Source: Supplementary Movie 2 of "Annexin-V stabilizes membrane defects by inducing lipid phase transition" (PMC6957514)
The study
The authors use high-speed atomic force microscopy (HS-AFM), fluorescence microscopy and simulations to study how annexin-V, a protein that binds negatively charged lipids when calcium is present, interacts with the membrane beneath it. The membranes are artificial, made from two lipids, DOPC and DOPS (1:1); there are no cells.

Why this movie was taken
It documents the starting membrane system, before annexin-V is added. Lipid vesicles are delivered onto a flat mica support in buffer (pH 7.4) containing 2 mM calcium. HS-AFM scans a fine tip over the surface line by line, without any fluorescent label. The colour shows topography; the paper gives no colour scale for this movie, but by the usual AFM convention brighter means higher. Single panel, 700 nm x 700 nm, 0.94 s per frame; the printed clock runs from 0.00 to 186.12 s. No scale bar is visible in the first and last frames.

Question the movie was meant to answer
How does the lipid material on the mica surface change over time when vesicles are delivered to it?

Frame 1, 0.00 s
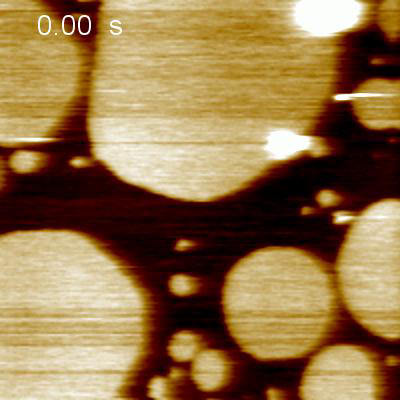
The system is a supported lipid bilayer assembling from vesicles of DOPC, which is zwitterionic, and DOPS, which is negatively charged. Mica is also negative, so calcium probably helps bring DOPS to the surface by bridging and screening the charges. In other supported-bilayer work, adsorbed vesicles flatten and rupture into bilayer discs whose exposed edges cost energy. This line tension rounds the discs and favours their fusion, while newly arriving lipid enlarges them. The movie tests whether these patches grow, merge and close into a continuous sheet, the substrate annexin-V will later bind.

At 0 s, assembly is well under way but incomplete. Lipid already covers more than half of the field as plateaus of similar height, as expected for single bilayers, separated by lower channels that are probably bare mica. The patches range from islands a few tens of nanometres across to a sheet over 400 nm wide. Their smooth, convex outlines fit a fluid membrane shaped by line tension, and several neighbours lie close together with a gap still visible between them. Two much taller bodies sit on or against the edge of the largest patch and are probably intact or partly collapsed vesicles, a possible lipid reserve. The smallest islands could be small ruptured patches or flattened vesicles; one frame cannot tell.

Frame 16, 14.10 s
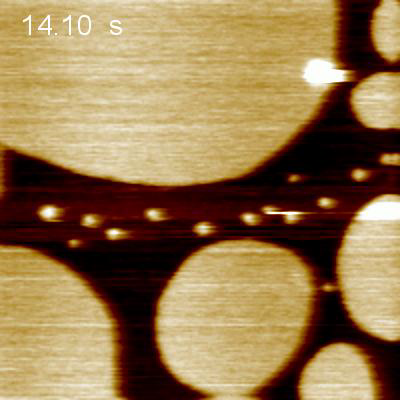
The bilayer patches are coarsening by fusion, then relaxing as fluid membranes do. By 2.82 s the central disc has joined the small islands beside it, and the merged patch is still indented where they met; by 3.76 s it is a plain oblong. Most of the growth comes in that first second: its area rises from about 29,000 to 50,000 nm², roughly twice the gain those islands could supply, and reaches about 57,000 by 14.10 s. A tall signal beside it at 1.88 s may be a vesicle that ruptured and added lipid. Line tension then rounds the oblong over about 10 s.

The two upper patches are still apart at 5.64 s and form one sheet by 6.58 s. Joining is fast once edges meet; the new edge smooths more slowly. Proximity alone is not enough: the lower-left patch nears the central disc without fusing, then its edge withdraws, perhaps as it reshapes beyond the field.

One tall body has disappeared by 3.76 s, by rupture or detachment. The other breaks into pieces along the sheet's edge from 7.52 s and is next seen whole about 150 nm farther along it, so it was probably moved or replaced rather than anchored. About ten small particles now dot the central channel, loosely held vesicles or lipid fragments, so supply probably continues.

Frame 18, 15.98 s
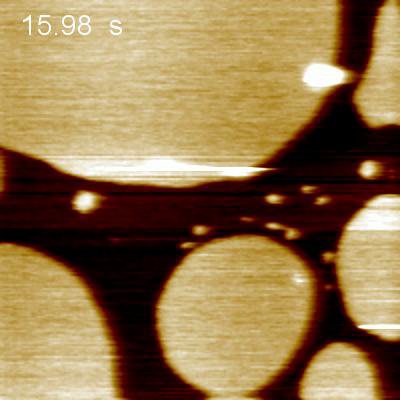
The bilayer keeps coarsening: the two small patches near the tall body fuse into one elongated patch. They are still separate at 15.04 s, but share a broad neck by 15.98 s, so a gap of roughly 20-25 nm closes and the junction widens within about a second. Their slanted, slightly indented outline shows that line tension has begun to smooth the joint but has not yet rounded it.

The particles in the channel rearrange just as quickly. Most of those on one side disappear, a single larger particle now lies there, and another large one sits near the opposite end. Small vesicles or lipid fragments may have merged, moved, or joined the adjoining sheet, whose edge has become slightly wavy. At 15.04 s a height disturbance upsets nearly the whole scan, so the tip could also have swept the particles, as expected if they are only loosely held.

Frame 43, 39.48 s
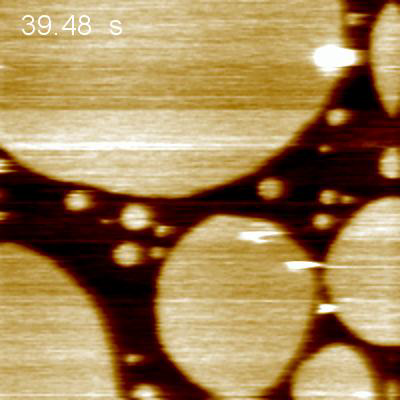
Fresh lipid is probably still reaching the open channels, where it forms small bilayer islands that coarsen while the larger patches advance. Between 19.74 and 28.20 s the specks multiply and reshuffle. A close pair beside the sheet at 28.20 s is replaced by one round island by 29.14 s, probably by fusion and rounding within a second. This island, about 45 nm across, then stays nearly in place with a plateau-like top, suggesting a flat bilayer disc rather than an intact vesicle. The smallest particles still come and go, but the larger islands persist.

The central disc extends toward the sheet, whose edge also advances and becomes smoothly convex, roughly halving their gap. Absorbed fragments or vesicles could supply this area, though tip-assisted transfer remains possible: in other AFM work on DOPC patches on mica, scanning dragged lipid together into larger patches (PMC3588056). The disc and its right-hand neighbour now lie 15–20 nm apart without fusing. The recently joined patch loses its indentation by 19.74 s, as line tension predicts. The tall body persists, so it has not released all its lipid.

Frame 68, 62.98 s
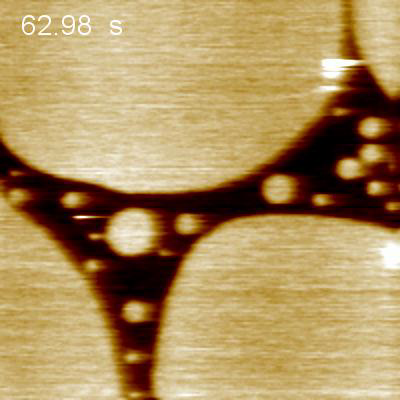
The bilayer takes its largest coarsening step so far: the central disc, its right-hand neighbour and the small lower patch become one sheet. They are still separate at 49.82 s but joined at 50.76 s, after the narrow gap between disc and neighbour had held for about ten seconds. So edges can sit close without fusing until a fluctuation, added lipid or the tip bridges them. Tall, streaky material at that gap beforehand makes a rupturing vesicle or tip assistance plausible. By 55.46 s line tension has nearly smoothed the joint.

The channel islands follow the same rule. One disc is enlarged and irregular at 51.70 s, and by 52.64 s it and its neighbour have become one round island about 85 nm wide, with roughly their combined area. The lower-left patch then advances as the island beside it vanishes, probably by absorption. Small particles keep appearing, so supply probably continues, while bare mica shrinks into narrow, branching channels. The tall body at the sheet's edge, intact through 62.04 s, abruptly loses more than half its footprint at 62.98 s: it may be collapsing, detaching or being dragged. In the same frame another tall body appears on top of the lower-right sheet at the border.

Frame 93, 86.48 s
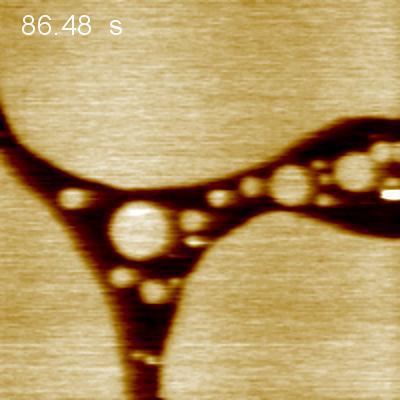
The upper sheet fuses with its right-hand neighbour, and the joined edge zips along the channel between them. The tall body at that junction stays less than half its former size until it vanishes by 69.56 s, so its earlier loss was lasting; it may have given up lipid or been stripped by the tip. It probably does not bridge the gap directly: at 68.62 s the channel is already closed some 75 nm away while the body still sits beside the open part. The sealed end then retreats about 130 nm in 4.7 s, near 28 nm per second. Line tension draws the remaining cusp almost flat by 75.20 s, and the island beneath it is gone by 73.32 s, probably absorbed.

Other channel islands enlarge: the largest widens from about 85 to 105 nm, roughly half again in area. Many smaller discs persist, favouring uptake of fresh lipid over islands simply feeding on one another. A tall particle appears at 78.96 s; one disc lies beside it at 79.90 s and a second takes its exact place by 81.78 s, the clearest hint so far of vesicle rupture. The island at the right border vanishes by 79.90 s as the lower sheet's edge steps forward about 15 nm there, probably absorbing it. That edge later retreats about 20 nm, probably as the sheet reshapes beyond the field.

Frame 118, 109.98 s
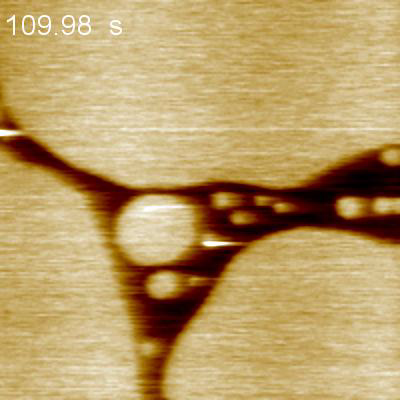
The channel islands first store incoming lipid, then pass it to larger bilayers in a burst of fusions. Beside the largest island two small discs become one by 94.00 s, and the product widens further by 95.88 s as a tall particle nearby comes and goes. Of the two right-hand discs, the nearer widens from about 65 to 75 nm between 94.00 and 97.76 s and to about 83 nm by 103.40 s. The first gain is about a third in area and coincides with the loss of small specks around it, which could supply most of it; the later growth needs more lipid.

The burst comes within one frame. At 107.16 s both right-hand discs have disappeared and the upper sheet's edge is jagged and bulging at their former position, most likely because it absorbed them. In the same frame the largest island and its neighbour are caught as a dumbbell, joined by a broad neck. By 108.10 s line tension has rounded it to one island about 130 nm across, close to their combined area, and the lower-left sheet gains a shoulder where a small disc had been. Crowding could explain this clustering, though a tip disturbance might have triggered it. By 109.98 s the sheet's jagged edge is smooth but still wavy. The three large sheets remain separate, but the channels between them are narrower.

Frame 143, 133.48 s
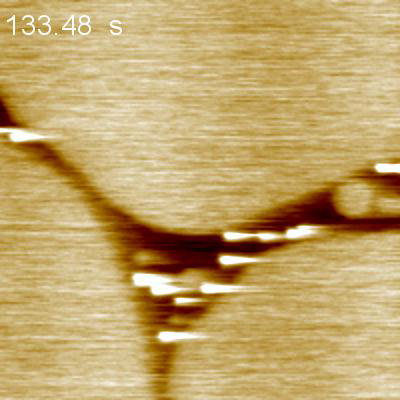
The upper sheet absorbs the largest channel island, which had first grown at its own neighbour's expense. A tall particle lies over the small disc beneath the island from 112.80 to 114.68 s; by 115.62 s both particle and disc are gone and the island has lengthened toward their place, consistent with fusion to which the particle added lipid or a bridge. The enlarged island rounds and sits against the sheet without joining until 121.26 s. By 122.20 s it has become a tongue of the upper sheet. Line tension then pulls the tip back about 50 nm by 125.96 s, most of it within the first second, leaving a shallow, convex edge. As the tongue widens, its flanks advance and the specks along the right channel disappear, most likely absorbed.

This retreat re-exposes surface in the three-way junction, where small discs soon appear. By 133.48 s about ten tall particles, probably vesicles, lie in the channels and almost none on the sheets. Vesicles therefore seem to lodge preferentially on exposed mica or bilayer edges, although tip sweeping could contribute. The three sheets still do not fuse.

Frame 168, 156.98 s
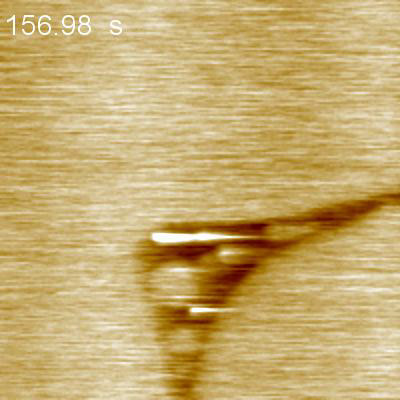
The upper and lower-left sheets fuse, sealing the long channel between them and leaving a smaller open pocket bordered by one continuous bilayer and the lower-right sheet. The channel narrows from 154.16 s, is a faint line at 156.04 s and is gone by 156.98 s, probably because an initial bridge zipped along the closely spaced edges. Tall material lodged in it had already vanished by 154.16 s, so it may have added lipid but did not bridge the final gap. Line tension has already drawn the pocket's new upper boundary almost straight.

Closure is not one-way beforehand. Between 134.42 and 149.46 s the lower-right sheet's edge retreats some 40-50 nm, the lower channel widens, and the uncovered area grows by about a third even though many tall particles lie there. Flow of lipid out of the field could explain this, as could the tip.

The islands still collect lipid. Two small lower discs become one by 149.46 s, consistent with fusion. The central disc then widens from about 65 to 90 nm by 153.22 s, as adjacent tall particles and a tiny disc disappear, favouring vesicle rupture as well as island fusion. On the right, a disc vanishes by 152.28 s as the sheets advance, probably by absorption. The lower-right sheet remains separate from the upper one, so closure is still incomplete.

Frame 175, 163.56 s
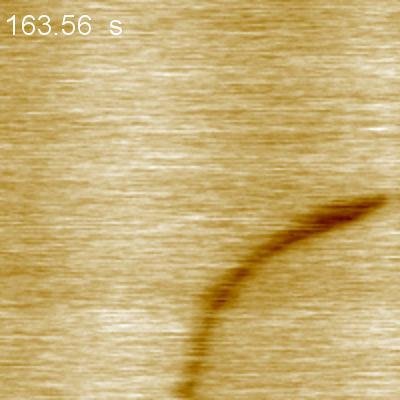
The continuous bilayer fills its open pocket mainly from one side. By 157.92 s it has absorbed the central disc, and its concave corner has swept forward while the lower-right sheet's convex edge barely moves. Line tension would drive this, since filling a sharp recess shortens the exposed edge. Absorbing the disc only transfers lipid that was already there, so covering the mica around it needs more, perhaps from the tall streaked body that vanishes in the same second or from flow beyond the field.

Narrowing then slows. Two tall particles, probably vesicles, stay in the shrinking channel, one shifting about 40 nm by 159.80 s. By 161.68 s both they and the remaining discs are gone, leaving a smooth arc roughly 30 nm wide. The particles may have ruptured into the edges or been swept away.

The facing edges then hold apart for about two seconds. At 163.56 s the channel ends just inside the field at the right, suggesting that the last two sheets have begun to join there.

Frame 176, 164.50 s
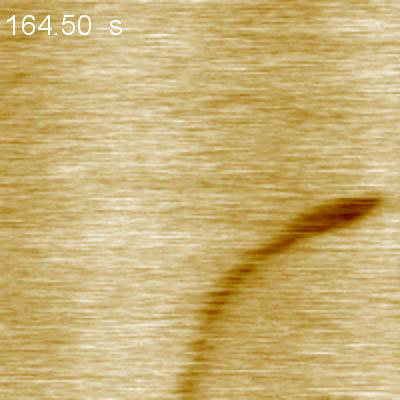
The last two bilayer edges are closing on each other, and the junction just inside the right border persists. The channel's end stays sealed and retreats perhaps 10 nm within a second, which supports the earlier suggestion that the sheets had begun to join there.

Closure is uneven along the channel. Just behind the junction the channel becomes blunter and keeps its depth, and the middle is unchanged within the noise, but the far arm narrows and loses about a third of its depth signal. Blunting fits line tension acting on a fluid membrane: withdrawing the pointed end shortens the exposed edge. Lipid covering the far arm need not come from the junction, because nothing near the junction opens enough to balance the loss; the connected sheets beyond the field are a likelier source.

The far arm looks faint and interrupted. The edges may be flickering toward contact there, but a gap this narrow also stops the tip reaching the mica, so a second fusion site is not established. No tall vesicle is visible at the junction.

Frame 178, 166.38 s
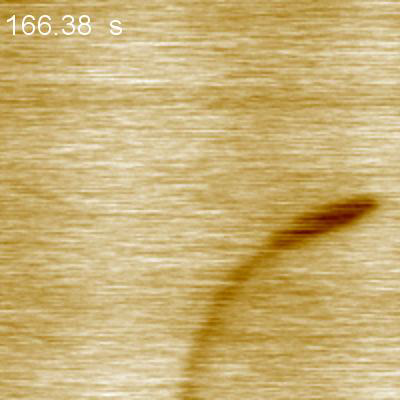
The two bilayer edges are pinching the middle and far parts of the channel toward closure, while a distinct open pocket remains behind the junction near the right border. The pocket stays about as deep and grows slightly longer toward the middle, by perhaps 20-40 nm over two frames, while the adjoining middle stretch turns from a deep trench into a faint groove, losing roughly a quarter of its depth signal. Some uncovered area may therefore have shifted into the pocket, with line tension favouring one compact opening over a long slit. But the pocket gains less than the rest of the channel loses, so most of the change is mica becoming covered or too narrow to read.

The groove is now shallow but continuous, without the earlier interruptions, so those were probably flicker and a second fusion site looks less likely. A gap too narrow for the tip to reach its floor would appear shallow, as would edges that touch and part faster than the scan. The sealed junction persists, moving by less than 10 nm.

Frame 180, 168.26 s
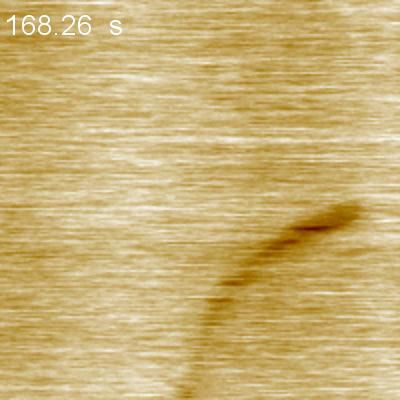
The fused bilayer is now zipping back along the last channel. The sealed end near the right border retreats about 15-20 nm in the first second and 10 nm more in the next, while the channel's far end stays in place, so this is edge movement rather than drift. Line tension favours it, because each step of joining removes two exposed edges.

The open pocket shortens, narrows and loses much of its depth, the middle groove darkens only in spots, and the far stretch fades into faint, broken patches. The uncovered area thus shrinks overall and is not just moved along the channel. Covering this mica probably needs lipid drawn from beyond the field or a slight spreading of the surrounding sheets, since no vesicle is visible here.

The shallower signal could also mean that the gap is too narrow for the tip or opens and closes during scanning, so the faint stretches are not proven to be fused.

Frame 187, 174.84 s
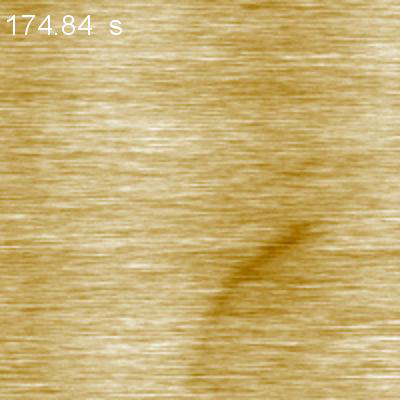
The bilayer keeps zipping shut from the sealed end near the right border, which retreats about 85 nm in 6.6 s. Its average pace is near 13 nm per second, spread over several frames rather than a single snap. This fits line tension pulling the joined edges along the channel against friction, probably from lipid sliding on mica across a thin water layer. The channel's remaining path hardly shifts, so this is closure rather than drift.

At 169.20 s the open pocket is briefly compact and deep again, then it turns into a shallow, diffuse groove. The middle stretch widens for a moment, from about 55 to 75 nm around 172.96 s, and is back near its earlier width by 174.84 s, so uncovered area may have passed inward before being covered. The far stretch reads as a continuous groove at 169.20 s, so its earlier broken look was probably flicker, not fusion; it has since lost well over half its depth signal. It may be nearly closed or too narrow for the tip. No vesicle is visible, so the lipid probably comes from the connected sheets.

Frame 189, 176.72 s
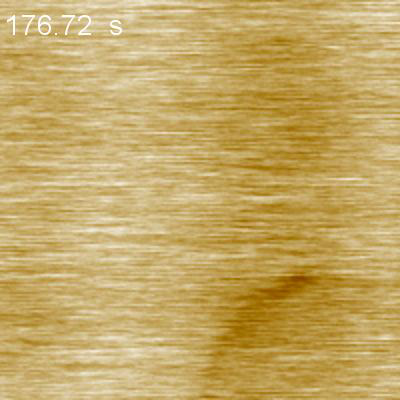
The bilayer shows no clear further closure in these 1.9 s. Its last channel keeps much the same curved shape and similar visible length, but the whole trace jumps about 70-90 nm away from the already sealed region. It is still near its old position at 175.78 s, while a strong height disturbance sweeps the scan, and displaced at 176.72 s.

Zipping would carry the sealed end along the channel's old path. Instead, the end now lies over what had been the interior of the lower-right sheet, while the rest of the groove moves roughly in parallel. That fits a shift of the scanned area, possibly from an instrument adjustment, better than membrane flow, so this jump should not be added to the earlier retreat.

The groove looks slightly broader and more diffuse, but this is within its usual flicker. The broad, faint lowering across the upper sheet has no sharp edge, so it is not evidence of a reopened hole. No vesicle is visible.

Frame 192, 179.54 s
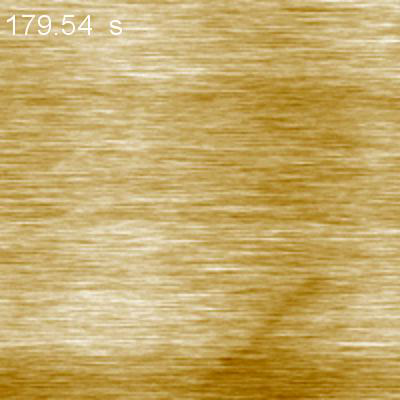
The last channel of the bilayer straightens over these 2.8 s, with little further zipping. The bowed groove flattens progressively, and most clearly in the last second: its middle shifts roughly 40-50 nm toward the lower-right sheet while its sealed end stays within about 15 nm. A rigid shift of the scan, as inferred for the previous jump, would carry the end along too. A new height disturbance does cross the far part of the groove at 179.54 s, however, and could distort it there, so the straightening is probable rather than proven.

Line tension would explain it, because a straight gap exposes less edge than a curved one. The lower-right sheet's convex edge would then give up area while the facing concave edge advances, perhaps by lipid flowing around the junction where the sheets have already joined. The groove also becomes thinner and fainter, consistent with continued narrowing, but a gap too narrow for the tip would look the same. Fusion along it is not shown, and no vesicle is visible.

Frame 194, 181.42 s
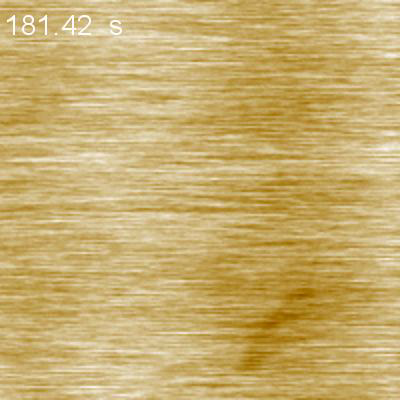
The last channel is contracting into a short slit, probably enclosed by bilayer on all sides. Its visible length falls from roughly 265 to 175 nm by 180.48 s and then holds. Most of the loss is at the far end, which withdraws about 70-80 nm, while the older sealed end near the right border moves only 20-30 nm. The far edges have therefore probably joined, so zipping may now proceed from both ends. The slit persists in two successive frames, making fusion likelier than before, although a gap too narrow for the tip could still continue beyond it.

The remaining slit becomes broader and more distinct as it shortens. Line tension favours a compact opening over a long one, and lipid displaced from its flanks could cover the vanished stretch. Some uncovered area has thus probably shifted rather than closed, and the slit's slight bend means the earlier straightening was not lasting. No vesicle is visible, so the connected sheets are the likeliest lipid source.

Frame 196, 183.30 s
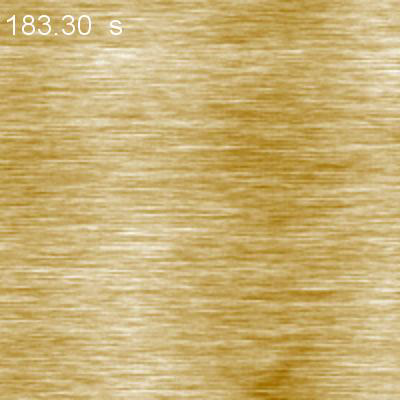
The bilayer shows no demonstrable further closure in these 1.9 s; the scanned area has probably shifted again. The remaining slit jumps about 110 nm toward the lower-right sheet's former interior and now runs out of the field at its far end. It is still faintly traceable near its old position at 182.36 s, when a strong height disturbance crosses the lower part of the scan, and is displaced in the next frame. Zipping would pull the sealed end along the slit's own path, whereas this end lies well to one side of it and the slit keeps a similar slant.

The shorter visible length, roughly 110 nm, therefore cannot be read as lipid covering more mica, and whether the far end is still sealed cannot be checked. Elsewhere the bilayer shows no clear reopened channel or new vesicle, so the earlier junctions appear to hold as far as the scan noise allows.

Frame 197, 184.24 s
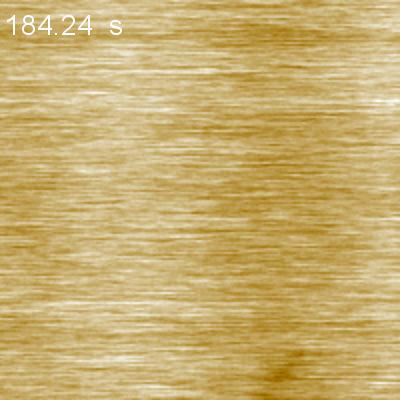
The bilayer holds its closed state over this single frame, with only a hint that the last slit is becoming more compact. The slit's sealed end stays within about 15 nm of its previous position, so the earlier sideways jump did not continue, as expected if that was a one-off shift of the scanned area rather than lipid flow.

The slit's distinct part now ends just inside the field, roughly 85 nm long instead of about 110 nm. That could mean the far edges have joined, with line tension gathering the uncovered mica into a shorter opening. However, low signal still appears beyond it at the border, and one frame is within the slit's usual flicker, so sealing there is not established.

Elsewhere the height differences are broad, streaky and without sharp edges, which fits scan noise over continuous membrane rather than new holes. No vesicle is visible.

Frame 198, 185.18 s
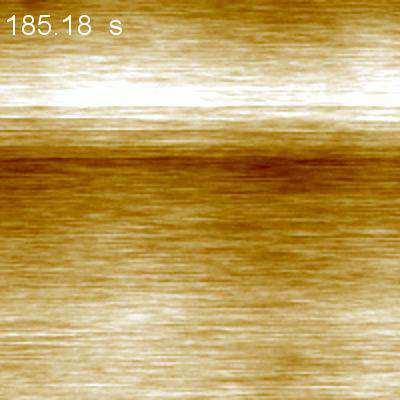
The bilayer shows no demonstrable change in this 0.94 s: the last slit is still open. Away from the disturbed lines a short, faint slit remains at its former place, with the same slant and a depth signal within the range of the previous two frames, so lipid has not yet covered it.

A strong height disturbance crosses the full width of the upper scan, raising one band of lines and lowering the next. A membrane edge or ruptured vesicle would be bounded in both directions and curved by line tension, so this is neither a new lipid layer nor a reopened hole, but most likely a momentary change in tip height. Two similar disturbances each came just before the scanned area jumped by about 100 nm, carrying the slit toward the nearest border both times. No channel or vesicle is recognisable elsewhere, which is consistent with the earlier junctions holding, though the disturbed lines could hide small defects.

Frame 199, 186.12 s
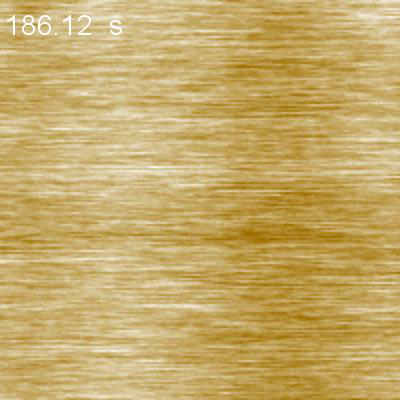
The supported bilayer now reads as one continuous sheet across the whole field, with no recognisable slit, island edge or vesicle. The height band of the previous frame has gone within 0.94 s without leaving a step, which confirms that it was a tip or scan disturbance and not a layer of lipid. What remains is fine line noise and a broad, soft-edged lowering that runs the full length of the scan. An open patch of mica would instead have a sharp rim, so this is probably background.

The slit's absence is weak evidence of closure. The two earlier disturbances of this kind were each followed by a jump of about 100 nm in one direction, and a third such jump would carry the slit, which lay within 70 nm of the border, just out of view. Line tension would favour eliminating so small an opening, but the final fusion was not witnessed.

Over the movie, vesicle-derived patches grew, fused and smoothed into a nearly featureless DOPC/DOPS membrane, which gives annexin-V a continuous, negatively charged surface to bind with calcium.

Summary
Vesicles of DOPC and negatively charged DOPS assemble into a supported bilayer on mica, probably aided by calcium bridging. At 0 s, rounded bilayer patches already cover about 60% of the field. Small discs grow in the channels between them, probably by vesicle rupture and by fusing with one another, and larger sheets then absorb them. Line tension, the energy cost of exposed bilayer edges, explains why fused patches round up within seconds: a dumbbell of two discs at 107.16 s is round at 108.10 s. Three patches become one sheet at 50.76 s, the upper sheets begin to join by 68.62 s, and the upper sheet absorbs the largest channel disc by 122.20 s. Covering then reverses for a while: uncovered area grows by about a third between 134.42 and 149.46 s as the lower-right sheet's edge retreats. The upper and lower-left sheets fuse by 156.98 s. The last two edges meet near the right border by about 163.56 s, and the junction zips back from 166.38 to 174.84 s. The remaining slit shortens and is still open at 185.18 s. At 186.12 s the field reads as continuous membrane, but the scanned area has probably shifted off the slit.

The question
Lipid delivered to mica changes from separate fluid patches into a nearly continuous bilayer through growth, fusion and edge smoothing. The movie answers this clearly for the overall course: compare 0.00 s (patches), 86.48 s (three large sheets with discs between them), 164.50 s (one channel) and 186.12 s (no recognisable gap). It answers only partly how the lipid arrives. Tall particles vanish as discs appear or enlarge nearby, and between 78.96 and 81.78 s a disc takes the exact place of one, but no vesicle is caught rupturing. The tip may also move material, as it does when DOPC patches are scanned on mica (PMC3588056). Final closure is unproven, because two earlier disturbances like the one at 185.18 s were each followed by a jump of about 100 nm.

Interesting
1. Bilayer edges 15–20 nm apart stay separate for about ten seconds (39.48–49.82 s), and later edges about 30 nm apart also hold (161.68–163.56 s). Charge or hydration repulsion, or limited lipid supply, could delay contact; hydration repulsion was proposed for polymer patches that keep a stable gap, whereas lipid patches fuse on their own (PMC9097520). The pauses are clear, the cause is a guess. Varying calcium, salt and DOPS fraction would test it.

2. At 133.48 s, about ten tall particles lie in the channels and almost none on the sheets, yet uncovered area grows over the next 16 s. Vesicles may bind mica or edges preferentially without rupturing at once. I am moderately sure of the preference, since the tip could sweep particles off the sheets and one tall body did sit on a sheet at 62.98 s. Labelled vesicles imaged without a tip, and scans at different forces, would test it.

3. The last junction zips at roughly 13 nm per second (168.26–174.84 s), about half the pace of the cusp between the upper sheets (near 28 nm per second, 68.62–73.32 s). Lipid supply, friction with mica or the shape of the gap could set the pace. The rates are fairly secure, their cause is not. Changing the support, temperature or vesicle supply would separate these.

